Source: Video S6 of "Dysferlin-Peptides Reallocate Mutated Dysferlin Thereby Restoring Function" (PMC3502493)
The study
Dysferlin is a membrane protein involved in calcium-dependent repair of the muscle cell membrane (sarcolemma); mutations in its gene cause limb girdle muscular dystrophy 2B. The authors add short dysferlin-derived peptides, coupled to the cell-penetrating peptide TAT, to cultured patient muscle cells and test what they do to mutant dysferlin and to membrane repair.

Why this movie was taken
It is one of three films of wounding by atomic force microscopy (normal myotubes, mutant untreated, mutant peptide-treated). This is the untreated one: primary human myotubes from a patient homozygous for DYSF p.L1341P, no peptides added, at 37°C. The brown bar entering from the left is the silicon cantilever, used to set a 2 µm longitudinal cut with a force of 40 nN. Microscope camera view, 40× objective; no fluorescent marker is mentioned. The green-framed inset at top right appears to enlarge the small green box. The printed clock runs from 0 to 152 s; no scale bar is visible in the frames supplied.

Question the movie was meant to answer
What happens at the myotube surface when it is cut by the cantilever and in the time afterwards?

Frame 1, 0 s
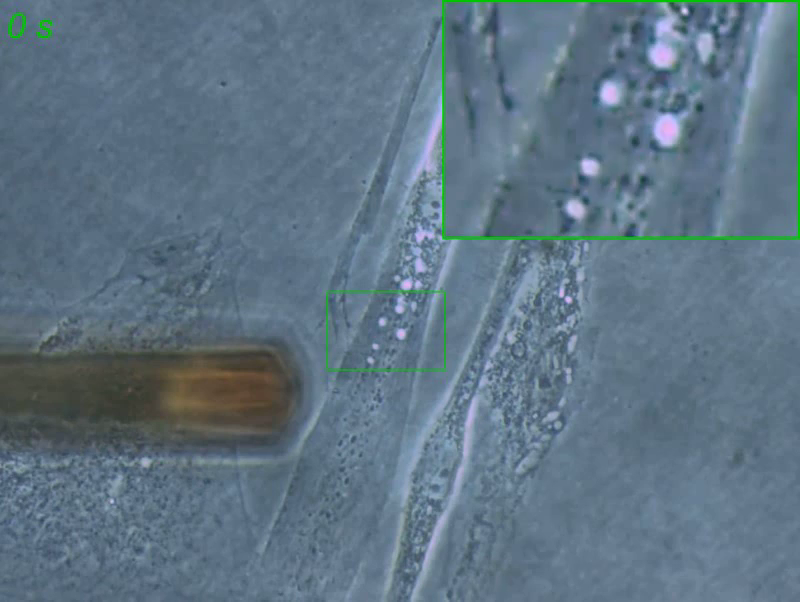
The cells being filmed are cultured human myotubes, long syncytia made by myoblast fusion, each enclosed by a sarcolemma that contracting muscle tears routinely. In healthy muscle, calcium entering through a tear triggers repair: vesicles gather and fuse with each other and with the membrane edges, while annexins and MG53 help cap the gap. Dysferlin, anchored in membranes and binding phospholipids through its C2 domains, supports this step. In this patient both gene copies encode L1341P dysferlin, which other work describes as misfolding and being retained or aggregating in the ER, so little may reach the surface. The 2 µm cut asks whether these myotubes can still reseal without peptide.

At 0 s the target myotube appears intact. Its borders are smooth and continuous, its cytoplasm stays inside them, and no bleb or outflow is visible. The cantilever's end lies beside the myotube, so I see no sign that cutting has begun. Inside, small dark granules, probably organelles such as mitochondria and lysosomes, lie along the cell's axis with larger bright round bodies, which could be lipid droplets or vacuoles. Without a marker, neither their identity nor any role in repair can be read here, but they give landmarks for later swelling or displacement. Neighbouring myotubes and flat, spread cells offer an uncut comparison.

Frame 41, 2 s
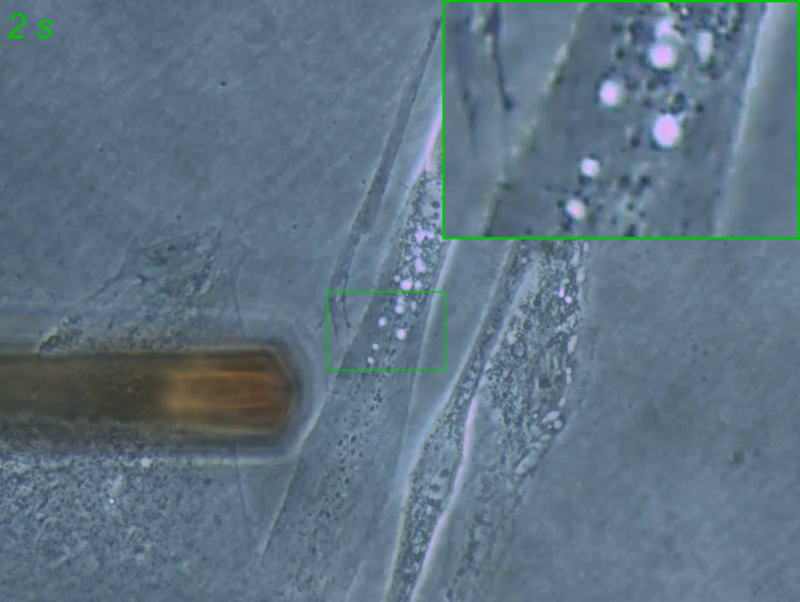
The myotube is still holding its resting state, with no sign that its sarcolemma has been breached. Both of its borders stay smooth and in place, no cytoplasm escapes, and the cantilever has not advanced from beside the cell. The large bright bodies keep their size and spacing, so the myotube is neither swelling nor contracting as it might if calcium and water were entering through a tear.

A few of the small dark granules between them may shift slightly, but this is near the limit of what can be resolved. If real, it would fit the local jostling of organelles in living cytoplasm, and it has no common direction that would suggest recruitment to a wound.

These two seconds therefore give a short baseline and say nothing yet about repair: without a visible breach, even a dysferlin-deficient surface would be expected to look intact.

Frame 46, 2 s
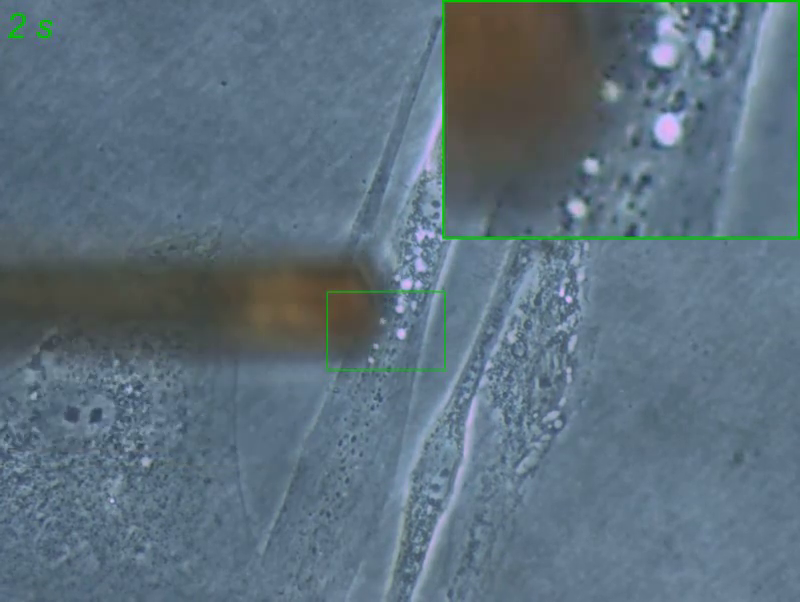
The cantilever has swung over the myotube, which stays where it was and shows no mechanical or wound response yet. The cantilever's end covers the myotube's near border and reaches the row of bright bodies. Its outline has blurred while the cell stays sharp, so it is probably moving fast, raised above the cell, or both. Contact, and therefore a cut, cannot be established from this view.

The exposed cytoplasm argues against any breach so far. The bright bodies keep their spacing, and the one that dims beside the cantilever is most likely shaded rather than emptied. Farther along the myotube, the smooth strip of cytoplasm just inside the far border looks as it did at rest, and that border stays straight, with no bleb, outflow or contraction. A small tear under the cantilever would be hidden, so the sarcolemma there is simply unobserved.

The neighbouring flat cell, now uncovered, shows a clear nucleus with two dark bodies, probably nucleoli, and looks undamaged. Because the clock still reads 2 s, I cannot time this approach.

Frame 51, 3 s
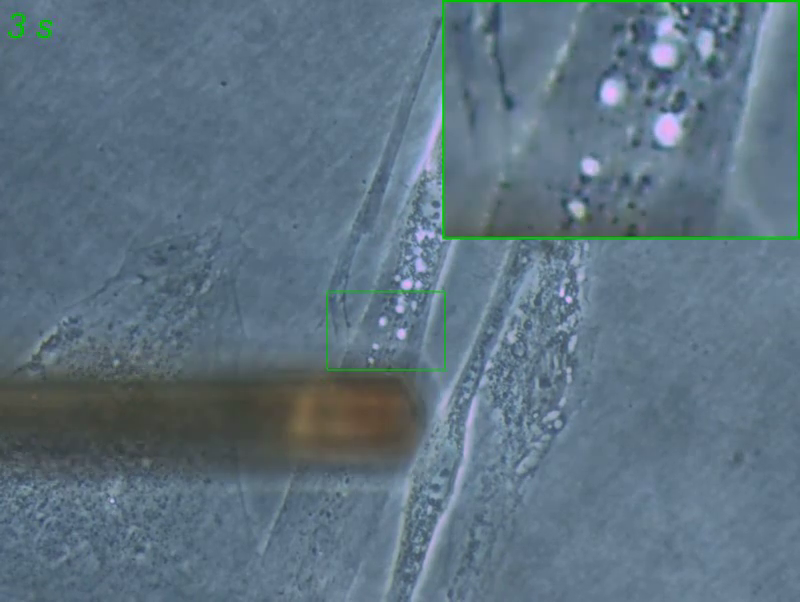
The cantilever has now come to rest across the full width of the myotube, farther along the cell, so this is probably where the tip will load the sarcolemma. The move itself was far longer than a 2 µm cut and was made with the lever blurred, so it was most likely travel above the cell and not the cutting stroke. The myotube and its neighbours did not shift with it, which also argues against the tip dragging through the cell on the way.

The bright bodies in the newly exposed cytoplasm keep their size and spacing. The one that had dimmed is bright again, which confirms shading. The near border is faint and beaded but traceable, with no bleb, outflow or contraction.

The membrane under the lever cannot be seen, so whether the tip already touches it is unknown. If a 40 nN load is applied here, the sarcolemma and the actin cortex beneath it should be dented first and then give way. The flat neighbour also looks unharmed where exposed.

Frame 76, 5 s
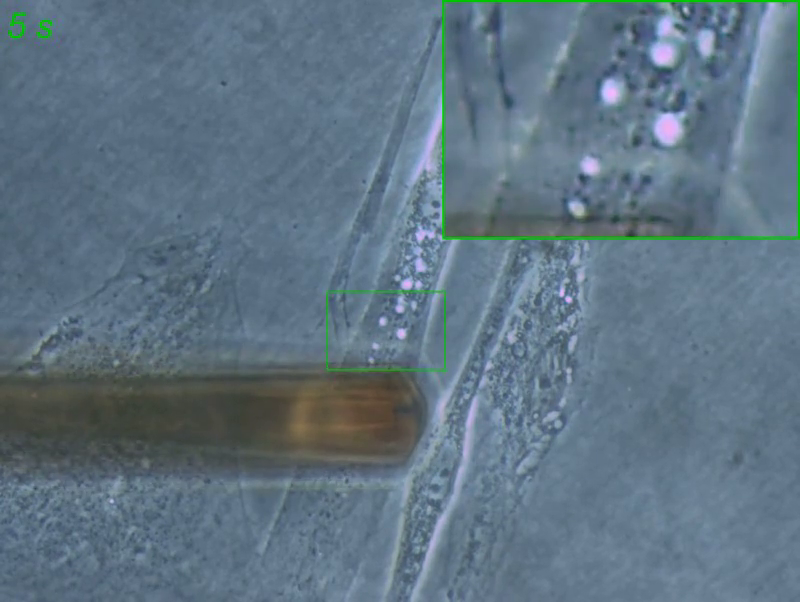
The myotube is probably being loaded and cut by the cantilever tip in this interval, although its exposed part shows no response. The lever's outline sharpens within about a third of a second of arriving, and it then stays over the same stretch for almost two seconds while the cells stay still and in focus. In the companion films of normal and peptide-treated myotubes the lever also rests over the cell for one to three seconds before leaving, so this pause is most likely the wounding step. A dark spot near the lever's end, probably the tip, lies over the cytoplasm just inside the far border.

If the tip is pressing there, the sarcolemma and cortex should be dented locally until the membrane gives way, but that spot is hidden, so neither contact nor breach can be confirmed. The bright bodies and dark granules beside the lever keep their places and sizes, and both visible borders stay put. The myotube is thus not being visibly dragged, shortened or swollen, and any deformation must be small or confined beneath the lever.

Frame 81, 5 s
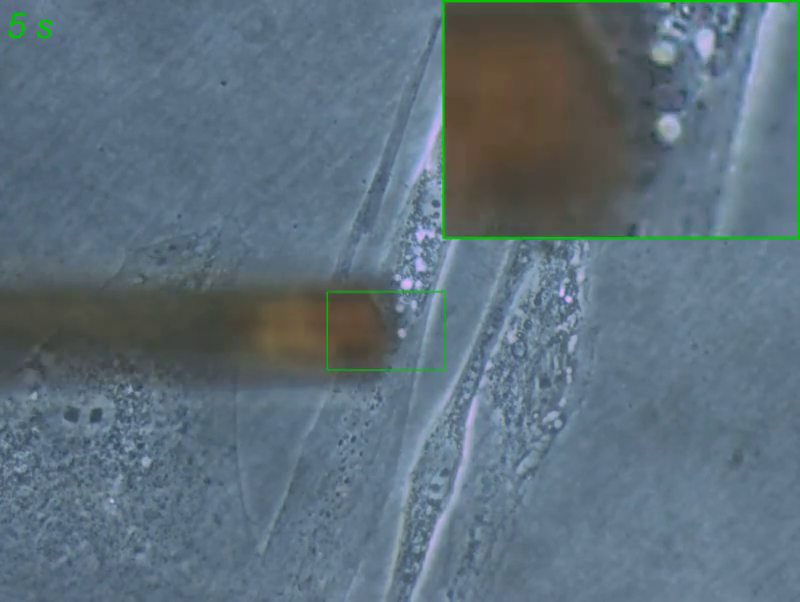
The myotube has just been released from the tip and carries the first sign of a cut: a thin pale streak, running along the cell axis just inside the far border, where smooth cytoplasm lay before the cantilever covered it. It is brightest at the end nearer the bright-body row and fades along its length. Its place beside the former tip position and its direction fit the planned longitudinal cut, so the wounding most likely happened while the lever rested on the cell.

The streak could be the slit itself, or cortex and membrane folded up along the tip's track. Transmitted light alone cannot tell whether the sarcolemma is open. The surrounding stretch shows no bleb, cytoplasmic outflow or local contraction: its dark granules lie in an ordinary scatter between borders that run on without an obvious gap. The wound is therefore narrow and confined, and too little calcium or water has yet entered to disturb the cell visibly.

The cantilever, blurred again, has moved back along the cell and now hides the near border and part of the bright-body row. The bodies still visible hold their places.

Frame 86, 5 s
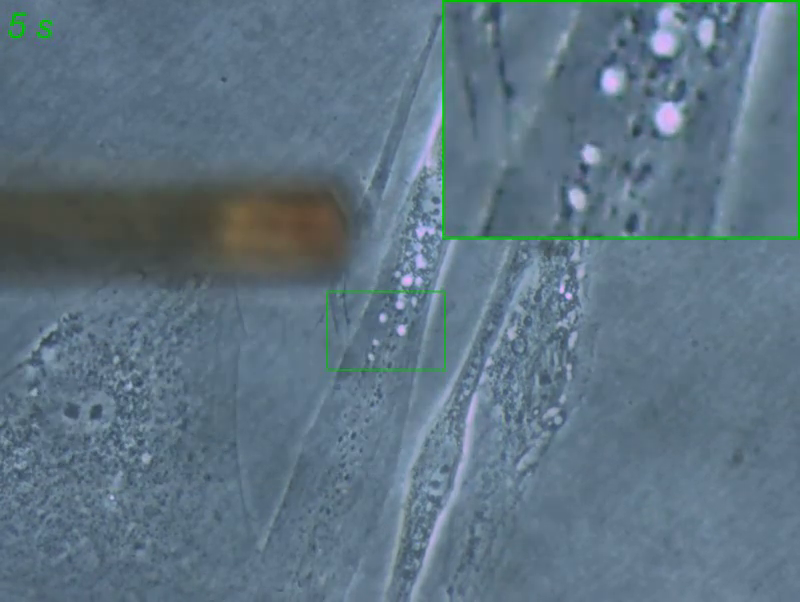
The myotube, now clear of the cantilever, keeps the pale streak of its probable cut and shows no gross response around it. The streak still runs along the cell axis just inside the far border, with its brighter end toward the bright-body row, and it has neither widened nor faded in this fraction of a second. A mark that stays with the cell after the lever has gone is not lever shading or glare.

The near border, hidden a moment ago, can be traced, and the bright bodies there are round and separate. Their brightening is lost shading. Their slight shift is shared by the flat neighbour's nucleus, so it is movement of the whole field rather than contraction. No bleb or outflow appears.

Fine dark streaks beside the near border are probably the tapering end of the thin neighbouring cell and lie away from the cut.

In other muscle cells, repair proteins such as annexin A2 reach a wound within seconds of calcium entry (PMC7565960). Less than a second is too short to judge repair here, and no granule has moved toward the streak.

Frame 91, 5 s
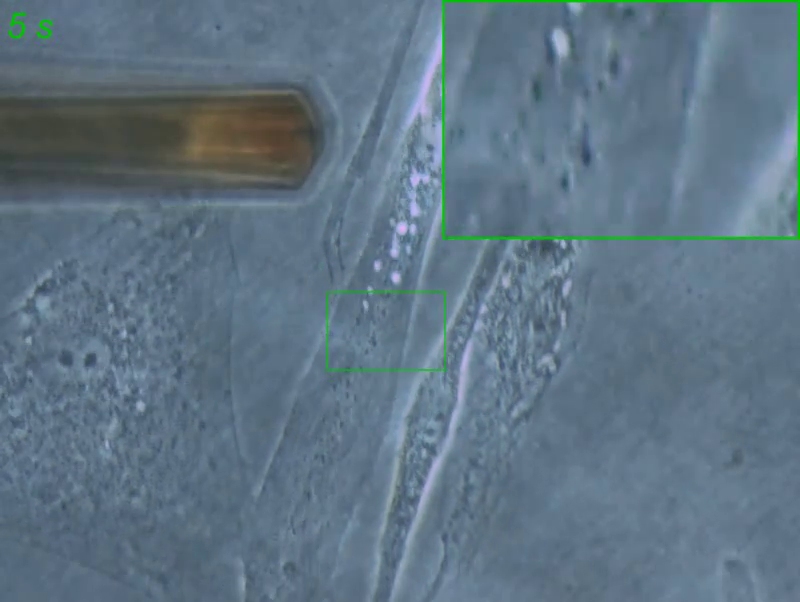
The wounded myotube is being carried to a new position, and nothing in this interval reports a further response. Its bright bodies, the far border and the flat neighbour's nucleus all shift together by the same amount, so the culture was moved and the myotube neither contracted nor was dragged by the tip. The inset now covers the stretch where the tip had rested, so the bright bodies have left that view rather than burst or emptied.

The cells look softer and the granules are drawn out along the direction of travel, which is motion blur and not a change in the cytoplasm. The pale streak of the probable cut cannot be judged while it is smeared in this way. No bleb, outflow or gap in the border is large enough to show through the blur.

The cantilever lies clear of the myotube. The dark streaks beside the near border now run visibly into the thin neighbouring cell, making a scrape mark less likely there.

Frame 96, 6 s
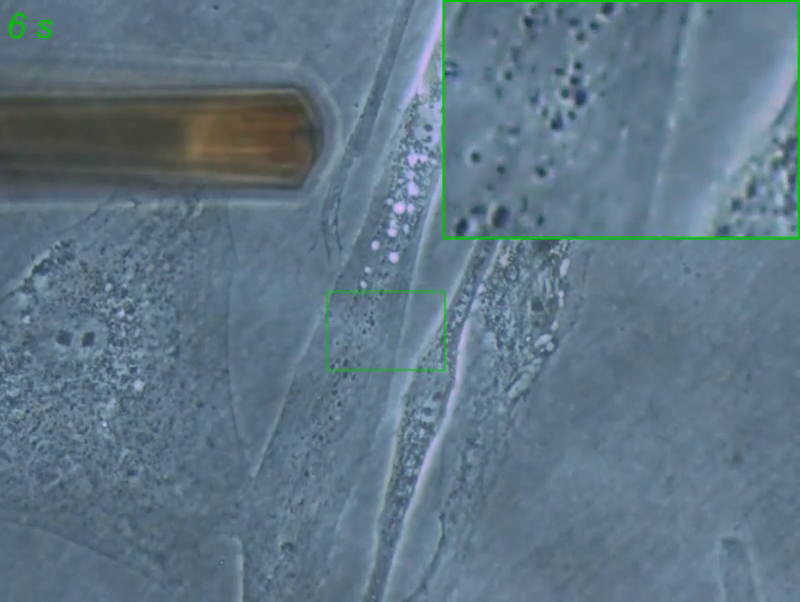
The myotube still carries the pale streak of its probable cut while it is moved to a new position under a stationary cantilever. As the movement slows and the cell sharpens, the streak reappears just inside the far border with the same course along the cell axis, so the wound has been stable through the move. Its bright bodies, its borders and the flat neighbour's nucleoli travel the same distance together, first quickly and then by little, so the myotube is neither contracting nor being dragged.

The cytoplasm now resolves into many round, dark granules, some clustered. This sudden appearance is not vesicle recruitment: a moment ago the granules were streaked along the direction of travel, and granules in the adjacent cell sharpen at the same time. They are probably lysosomes, mitochondria or small lipid droplets, and none has gathered at the streak.

The far border is thin but continuous, with no bleb or outflow. About a second after release, the wound has produced no visible swelling or granule traffic.

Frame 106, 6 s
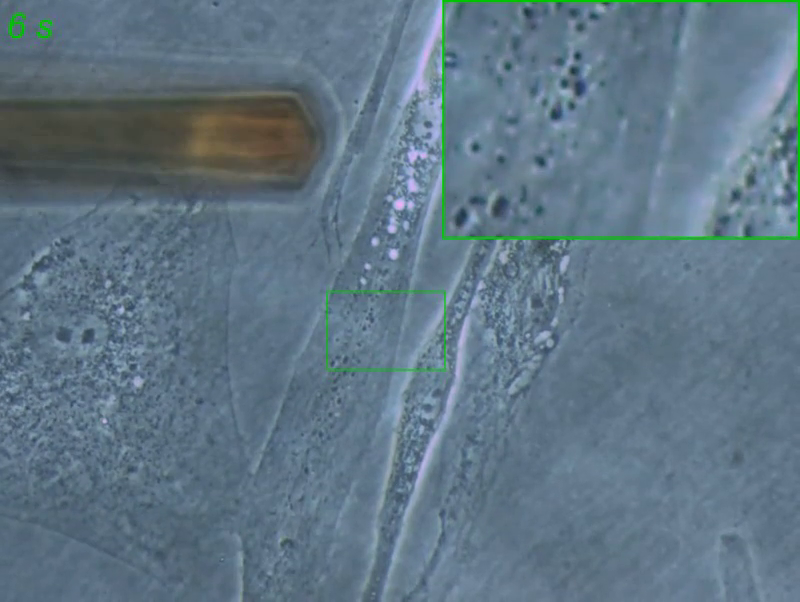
The wounded myotube did not visibly change: the pale streak of the probable cut keeps its position and length just inside the far border while the culture makes a last small part of its move. The bright bodies, the granule cluster, the far border and the flat neighbour's nucleoli all shift slightly together while the cantilever stays put beside the cell, so this is not contraction or tip drag.

Within the myotube, the dark granules keep their spacing and grouping as they are carried along. That suggests they are held by crowded cytoplasm and cytoskeleton, with any movement of their own too small to see over a fraction of a second. Granules streaming together or gathering at the streak would stand out against this. The far border remains continuous, with no bleb or outflow. Neither swelling nor visible closure has begun, so the interval says only that the damage is narrow and not spreading.

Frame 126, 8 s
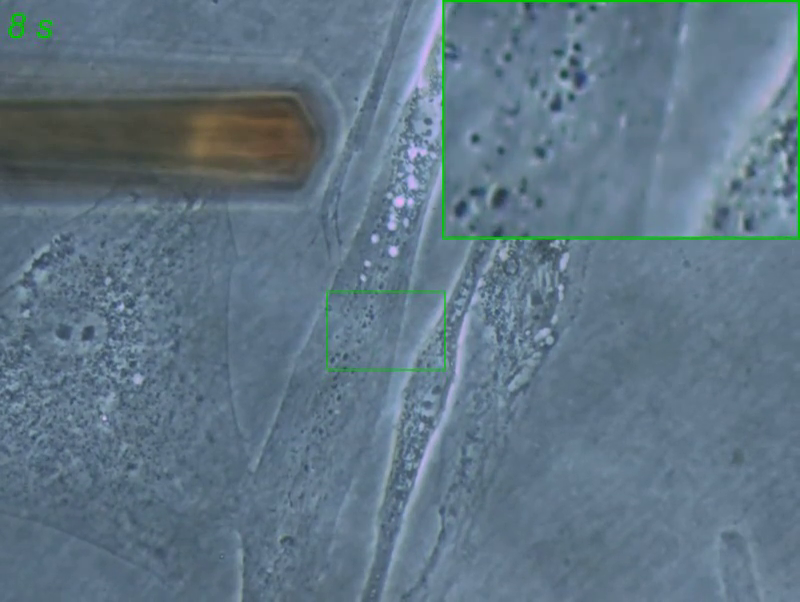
The probable cut in the myotube is beginning to change: the pale streak fades along most of its length, while its end nearer the bright-body row draws into a small bright speck. The fading part could be membrane and cortex settling back along the tip's track, or the slit closing from one end. The speck marks the place where the disturbance remains, as would a deeper puncture or a first small bleb. It is still tiny, so this is a cautious reading.

The culture has almost stopped moving and the cantilever is stationary beside the cell. The granule cluster, the scattered granules and the larger pair near the axis keep their places and grouping, apart from small wobbles near the limit of resolution. They therefore show no streaming or gathering at the wound of the kind calcium entry might provoke, although repair vesicles may be too small to see. The far border stays continuous, and the bright bodies keep their size and spacing, so there is no sign of general swelling, contraction or outflow.

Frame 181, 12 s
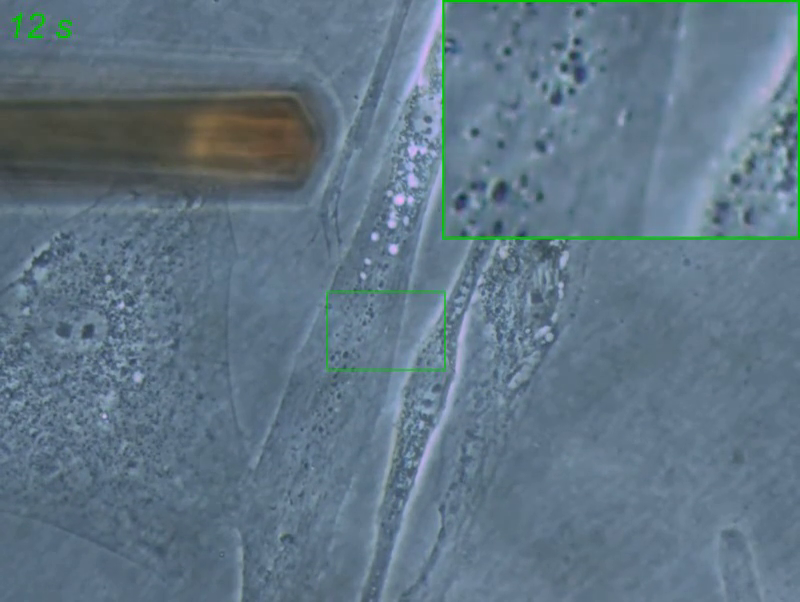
The probable wound in the myotube is now a single growing spot: the last of the pale streak fades into the surrounding cytoplasm, while the bright speck at its upper end roughly doubles in area and gains contrast. A slight focus shift does not explain this, because the dark granules around it keep the same sharpness. So damage along most of the tip's track has become invisible within about seven seconds of release, whereas one end has not settled.

The speck could be a small bleb pushed out through the tear, a slit gaping as the cortex draws back, or vesicles swelling and fusing beneath it. Calcium and water entering at an unsealed spot could drive any of these, but no marker reports either. Equally, the vanished part of the streak may be a folded surface that relaxed and need not have been resealed membrane.

The granule cluster, scattered granules and larger axial pair only jostle slightly, and none streams toward the speck. The far border stays continuous, and the bright bodies neither swell nor draw together.

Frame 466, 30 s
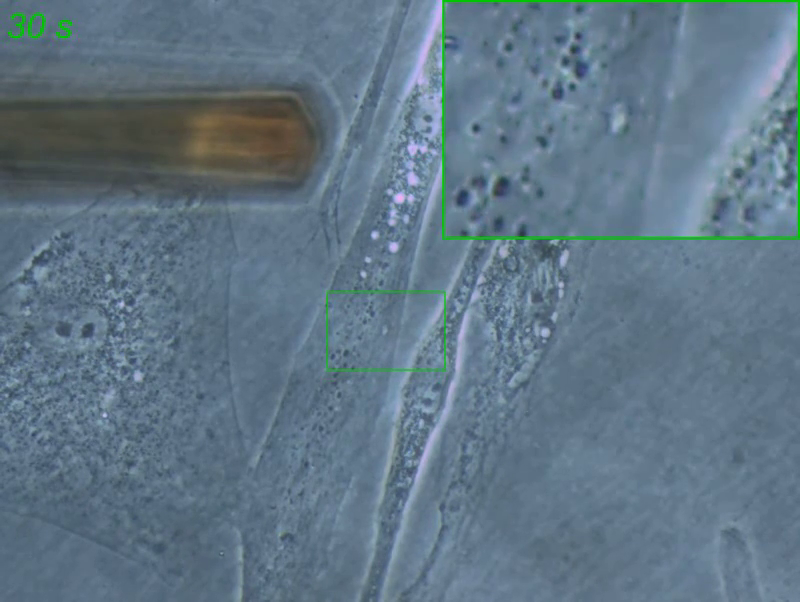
The myotube is now showing a clear local wound response. The bright speck left at one end of the cut mark grows over about ten seconds into a body lengthened along the cell axis, reaching its largest area at about 22 s, then shrinks slightly and holds to 30 s. By then the body has about three times the speck's area at 12 s, yet it spans only about a third of the original streak. Nearby dark granules keep their sharpness and place, so the growth is not a focus change.

The growing body could be a slit widening as the tensed cortex pulls back, a small bleb pushed through the tear, or swollen vesicles fusing beneath it; without a marker I cannot choose. Swelling over seconds fits water or membrane being added at an unsealed spot better than elastic recoil, which would probably be faster. No granules visibly converge on it, but repair vesicles may be too small to see. The border stays continuous, without gross contraction or outflow, so damage appears confined. The plateau is not evidence of resealing, since the body persists.

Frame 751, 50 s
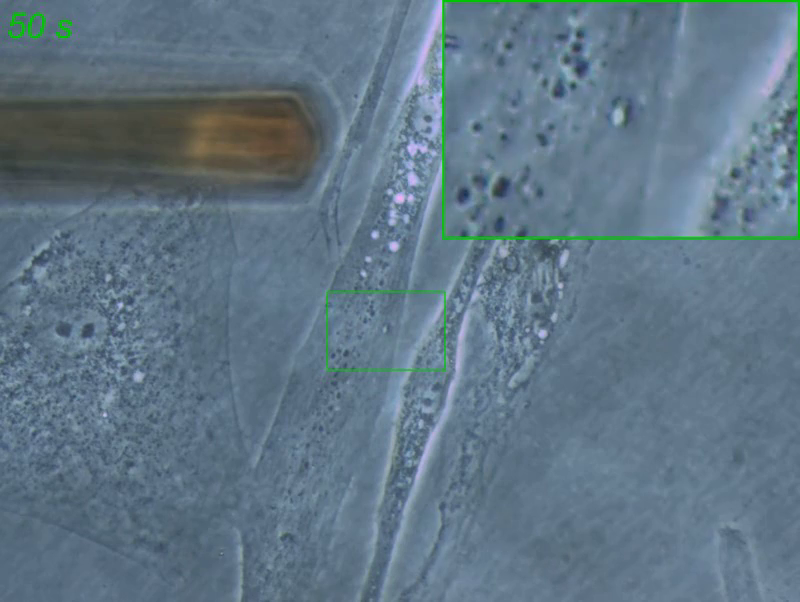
The suspected wound site is still active in the myotube: the bright body inside the far border lengthens slightly to about 35 s, then draws in to roughly half that length by 45 s. From about 43 s a dark rim builds up along the side facing the border, and it is well developed by 50 s. Granules nearby keep their size and contrast, so a focus change is unlikely.

Shortening into a rounder form fits a small membrane bleb or swollen vesicle pulled toward a sphere by surface tension better than a slit being steadily stretched wider, although a slit partly drawing together would also shorten. The dark rim could be the body's refractile edge as it thickens, or material gathering there. A second, much smaller pale dot appears between the body and the border, is clearest at about 40 to 45 s and dims by 50 s. It may be a vesicle or a minor surface fold beside the wound.

In dysferlinopathy biopsies, vesicles accumulate beneath disrupted sarcolemma (PMC3362551), but no granule is seen travelling here. The border is continuous, with no gross contraction or outflow. Without a dye, neither calcium entry nor resealing can be judged.

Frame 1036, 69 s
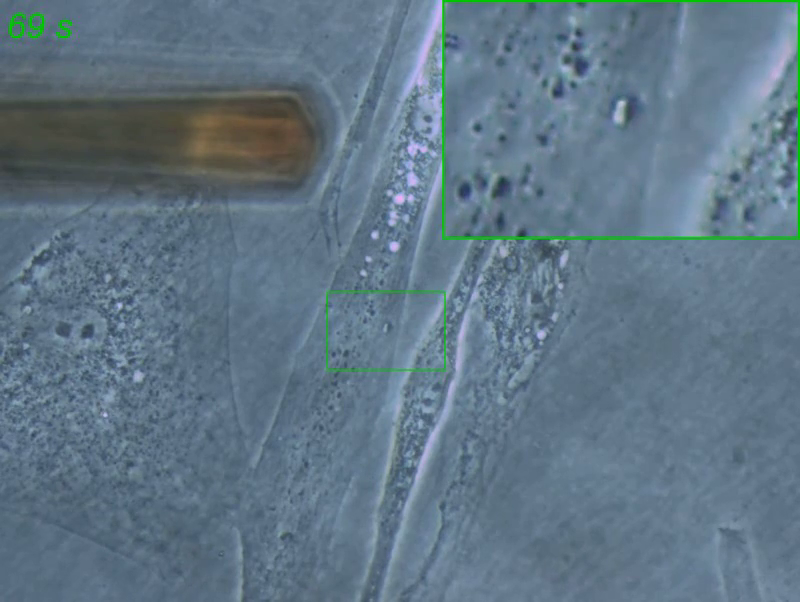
The suspected wound site is enlarging again in the myotube. Between about 50 and 62 s the bright body lengthens along the cell axis by nearly half, and its dark rim on the side facing the border broadens; both then hold to 69 s. By then the body looks more angular and perhaps two-lobed. Nearby granules keep their sharpness, so focus drift does not explain it.

Because the body has lengthened and not continued toward a sphere, a simple tension-rounded bleb fits less well. A bleb or vesicle gaining a second lobe, swollen vesicles packed together without fully merging, or a slit reopened by the cortex would all look like this. Whatever its nature, the site has not settled about a minute after the cut.

In laser-wounding work, normal human myotubes reseal and exclude the dye, whereas dysferlin-deficient ones do not restore integrity within 280 s (PMC3274833). Continuing change fits poor repair with L1341P dysferlin, but a sealed wound can also leave an active scar or bleb. Nearby granules keep their places and the border holds, arguing against gross cytoplasmic loss or contraction.

